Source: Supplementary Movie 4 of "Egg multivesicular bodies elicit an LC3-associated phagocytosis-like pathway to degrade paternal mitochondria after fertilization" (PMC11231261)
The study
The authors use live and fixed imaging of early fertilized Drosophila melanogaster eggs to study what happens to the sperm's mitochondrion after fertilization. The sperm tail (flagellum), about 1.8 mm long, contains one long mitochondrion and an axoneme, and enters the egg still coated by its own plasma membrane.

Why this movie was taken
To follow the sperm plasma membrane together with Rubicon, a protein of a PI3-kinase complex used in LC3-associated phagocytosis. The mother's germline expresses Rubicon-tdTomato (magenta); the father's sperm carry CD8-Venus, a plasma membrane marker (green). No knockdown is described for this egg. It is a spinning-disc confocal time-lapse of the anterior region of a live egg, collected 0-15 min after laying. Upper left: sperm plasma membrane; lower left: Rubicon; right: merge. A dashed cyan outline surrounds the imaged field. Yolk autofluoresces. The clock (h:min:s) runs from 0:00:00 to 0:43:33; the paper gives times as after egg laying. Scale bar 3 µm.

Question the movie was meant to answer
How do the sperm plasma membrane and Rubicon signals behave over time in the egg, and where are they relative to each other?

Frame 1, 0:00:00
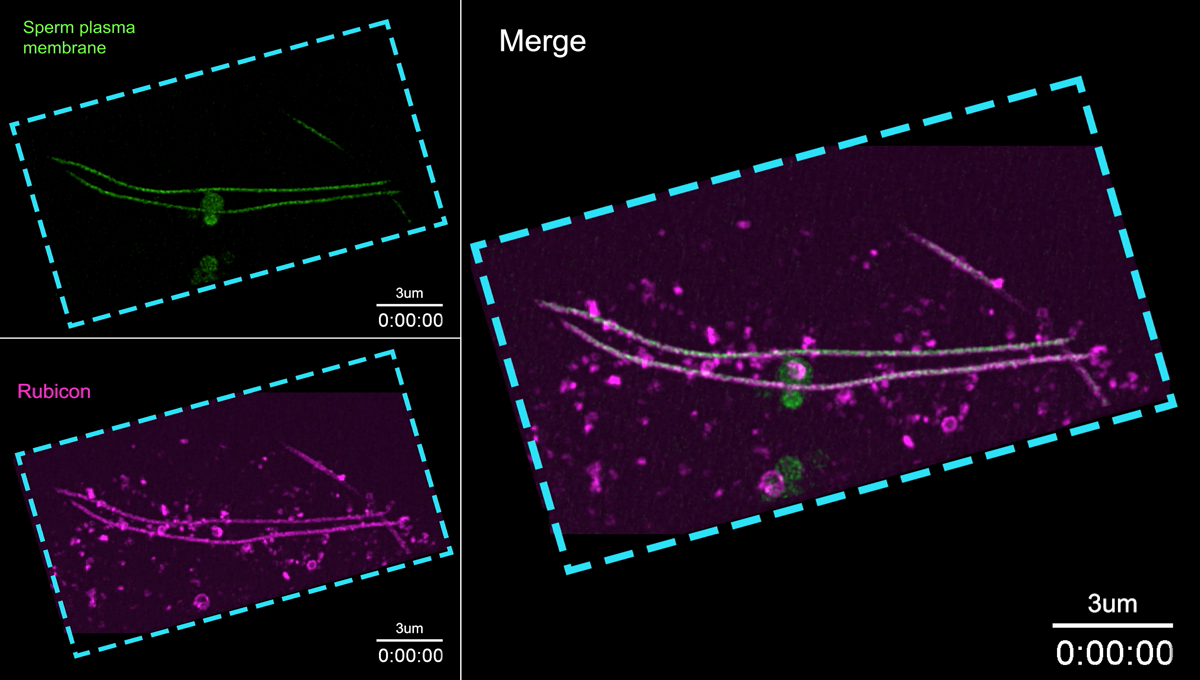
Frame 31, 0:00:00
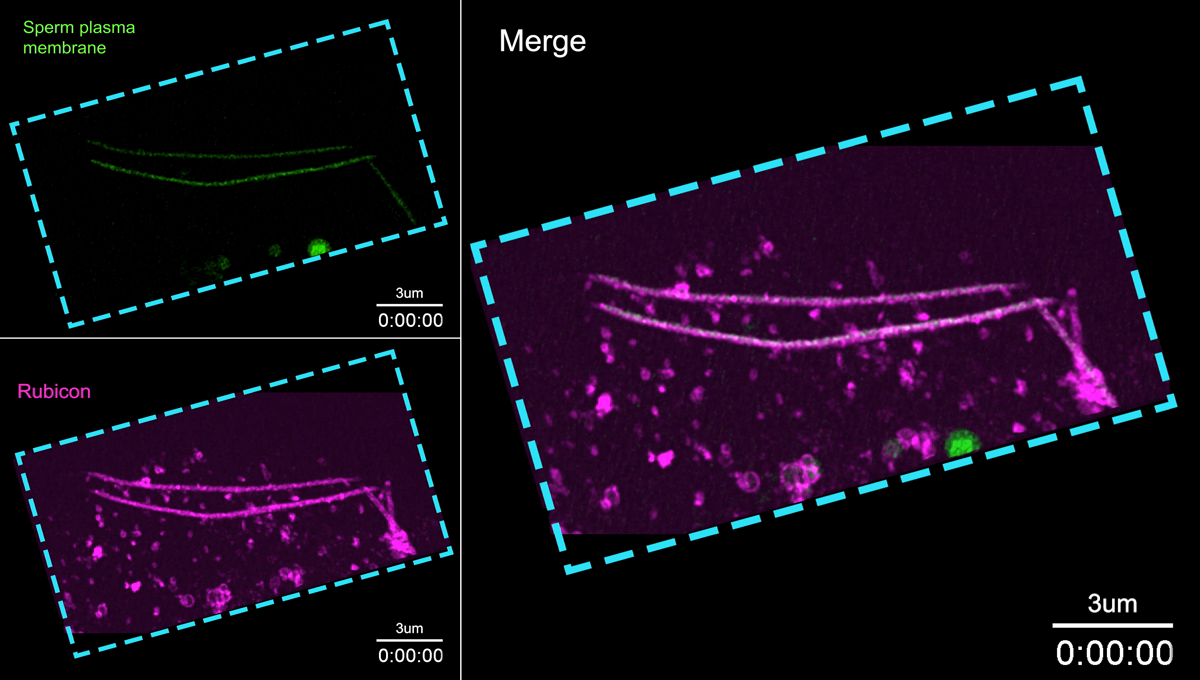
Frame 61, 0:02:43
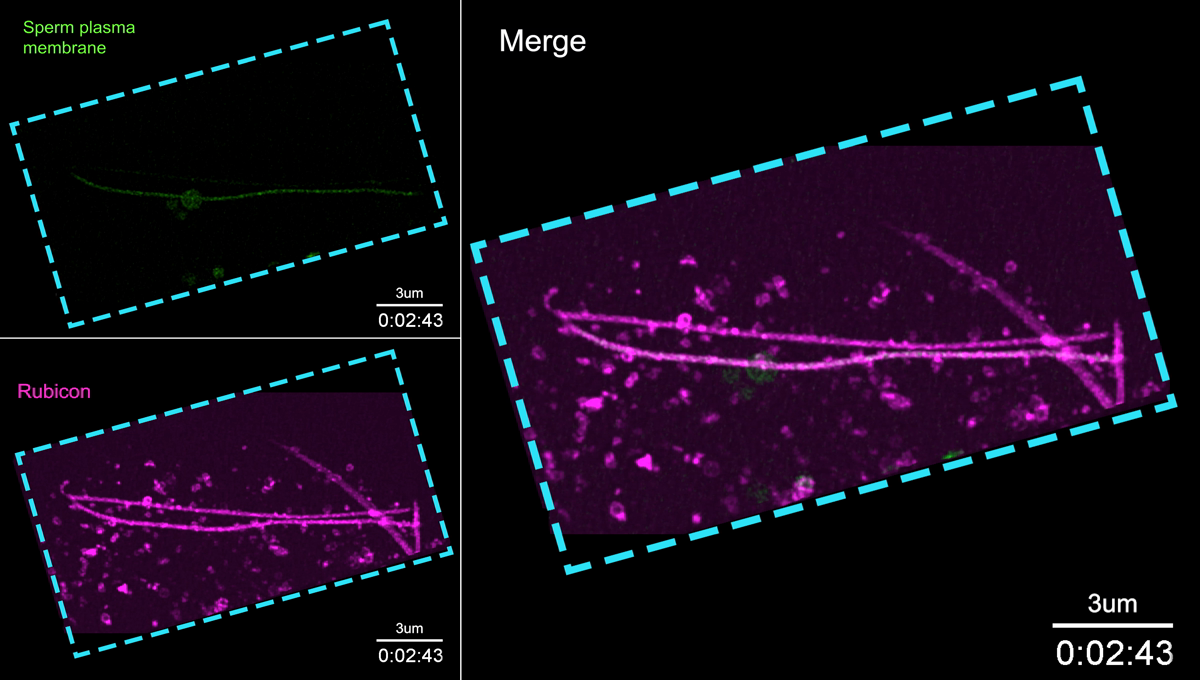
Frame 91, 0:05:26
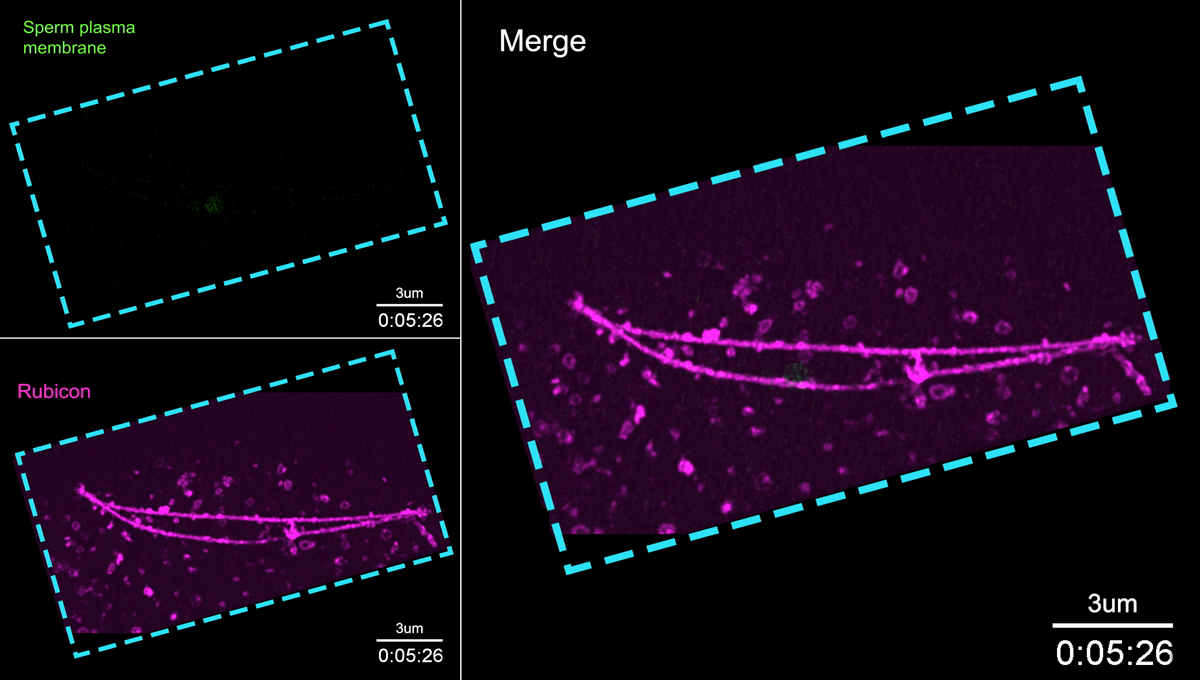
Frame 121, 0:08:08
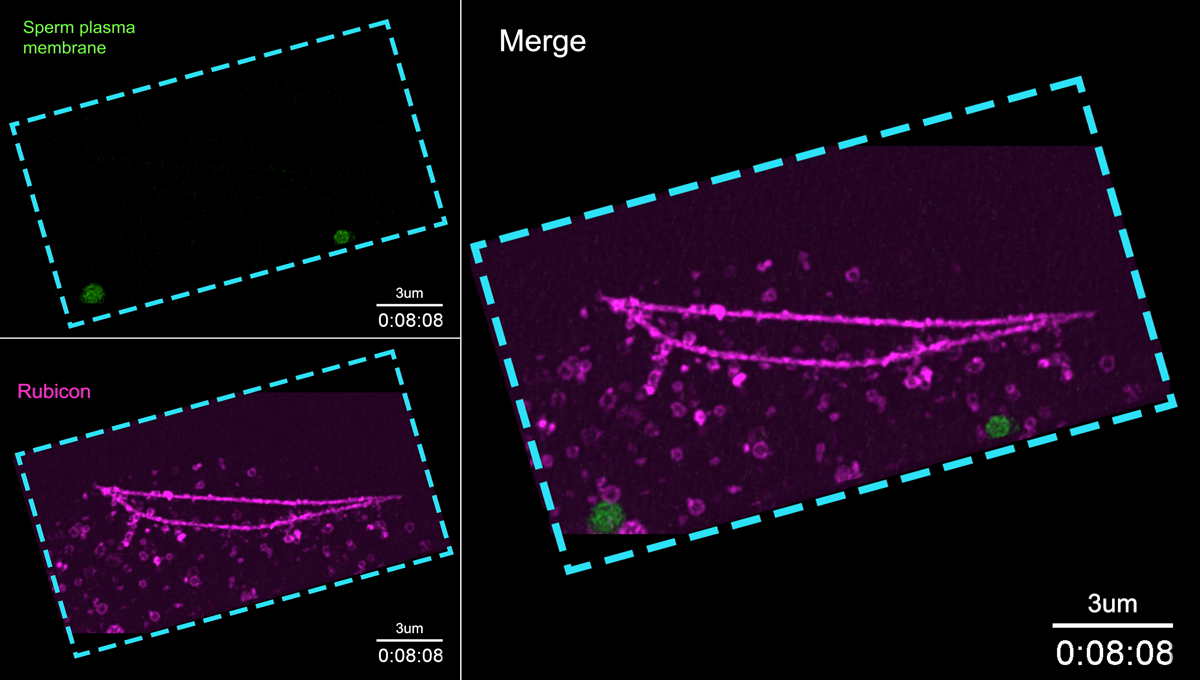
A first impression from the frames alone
Neighbouring tail stretches lose CD8-Venus about one interval apart. The frames show that the upper stretch keeps under half of its Venus in the 0:02:43 picture and about a sixth at 0:05:26. The lower stretch keeps about nine tenths and then about half, and nearly disappears only at 0:08:08. Uniform bleaching should not treat two adjacent strands so differently. Inference: membrane breakdown, or acid quenching of Venus, may proceed segment by segment or as a front along the tail. Early sperm membrane breakdown is already known in this fly, so the possible novelty is the local timing. Strand identity between pictures is not certain.

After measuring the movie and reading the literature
Neighbouring sperm tail stretches lose membrane label unequally
In the one fly egg filmed with this label, two side-by-side stretches of sperm tail, both already coated with egg vesicles, lost their membrane label about three minutes apart.

The fly sperm enters the egg with its whole tail still wrapped in plasma membrane. Egg vesicles carrying Rubicon coat the tail, and inside that sheath the membrane breaks down within 8-10 minutes of laying (the paper). The question was whether neighbouring tail stretches lose the membrane label at different times. It can be tested on one pair of strands in one egg. No other movie carries this marker, and no raw stack, bleaching control or acid-resistant tag is available, so the cause is untested.

In this egg they do differ. The movie holds each picture for 30 frames, giving pictures at 0:00, 2:43, 5:26 and 8:08. I traced both strands in the Rubicon channel and read Venus along them. The upper strand keeps 36-46% at 2:43, 10% at 5:26 and 2% at 8:08. The lower keeps 86-97%, 58% and 4%. Off-strand readings are close to zero. A straightened view at 5:26 shows the upper strand faint along its length beside a bright lower strand.

Simple artefacts do not explain the difference. Equal bleaching would keep the ratio of the strands constant, but it moves from 0.9 to 1.9 to 5.4. Loss of focus should dim Rubicon too, but on the upper strand Rubicon rises. A strand swap cannot rescue equal fading, because the strands start equal and diverge whichever is which. Depth loss specific to Venus remains possible.

What it means is partly open. No boundary moves along either strand, so a front is not supported, though slow sampling could hide a fast one. Breakdown and acid quenching cannot be separated here. Fixed, antibody-stained eggs show that the label is lost and that this needs Rubicon (Fig. 4b-d), which favours breakdown. Against a simple sheath-dose explanation, the strand that faded first carried less Rubicon. That may hint at a later step setting local timing, but saturation, bleed-through and coating before time zero leave this weak.

The source paper says vesicle engagement and mitochondrial elimination are asynchronous along the tail, and Fig. 4e prints these same pictures with one strand nearly gone at 5 minutes. It does not comment on membrane timing or plot it by stretch. Three movies labelling the paternal mitochondrion show unequal fading by eye, not measured. An earlier fly study of membrane breakdown used fixed eggs, and the passages read give no timing along the tail.

The result is real in one egg, expected from the paper's model, and adds the membrane step to a known asynchrony.

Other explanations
1. Uniform photobleaching or a display black level: about 3% as the cause of the difference. Equal fractional loss keeps the ratio constant, and a clipped black level could not reverse the starting order (upper slightly brighter in P1). Bleaching may add to the overall fading; no bleaching control exists.

2. Focus, depth or leaving the stack: about 8%. Rubicon on the upper strand stays bright. Venus-specific depth loss cannot be excluded without the raw stack.

3. Strand swap between pictures: about 15% that a swap occurred, but it cannot remove the inequality.

4. Acid quenching of Venus rather than breakdown: about 25% as a contributor. It would still be local asynchrony of sheath maturation. Untested.

5. A front moving along the tail: about 15%. No sharp boundary is seen in either strand; fifths along the upper strand in P2 are 128, 156, 165, 147, 174 and along the lower 230, 279, 272, 320, 287. Both rise weakly to the right, which a fast front could give; a front hidden in unseen folds also remains possible.

6. Two sperm in one egg: under 5%, not testable in this field.

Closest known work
Nearest, opened: PMC11231261 (the source). Same movie and stills; asynchronous vesicle engagement and mitochondrial elimination stated. What is left as new: a measured timing difference in membrane-label loss between two coated stretches, in one egg.

PMC1853072 (opened in passages, misfire): sperm plasma membrane breakdown followed in fly eggs with a CD2 membrane tag, needing Misfire; the tag persists on head and tail in mutants. Fixed eggs, and the passages read give no timing along the tail.

PMC11212964 (opened in passages, C. elegans polar body): an engulfed corpse's membrane breaks down inside a phagolysosome with Atg8/LC3 machinery. A compact cargo, so no neighbouring-stretch comparison.

Wilson et al. 2006 (Sneaky): seen only as a citation inside PMC1853072, not opened. The earlier study cited by the source as ref. 42 was not opened, so prior description there is not excluded.

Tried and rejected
Front along a strand: no boundary found in fifths or in the straightened view, though both strands rise weakly to the right in P2.

Rubicon amount predicting earlier loss: between strands the order is the opposite. Within strands the 10-pixel block correlation of Venus with Rubicon is weak and not significant in four of six cases (rho -0.24 to 0.16) and positive in the lower strand in P2 and P3 (rho 0.46, p=0.02; 0.40, p=0.05; a check, uncorrected for six tests), possibly bleed-through.

Extra right-hand stretches as further examples: too short and scattered to count.

Reading Venus from the merge panel was dropped because Rubicon leaks into its green values.

The automatic P3 upper trace was partly wrong and was replaced by the straightened view.

Not run: numerical comparison of mitochondrial fading in Movies 1, 2 and 5.

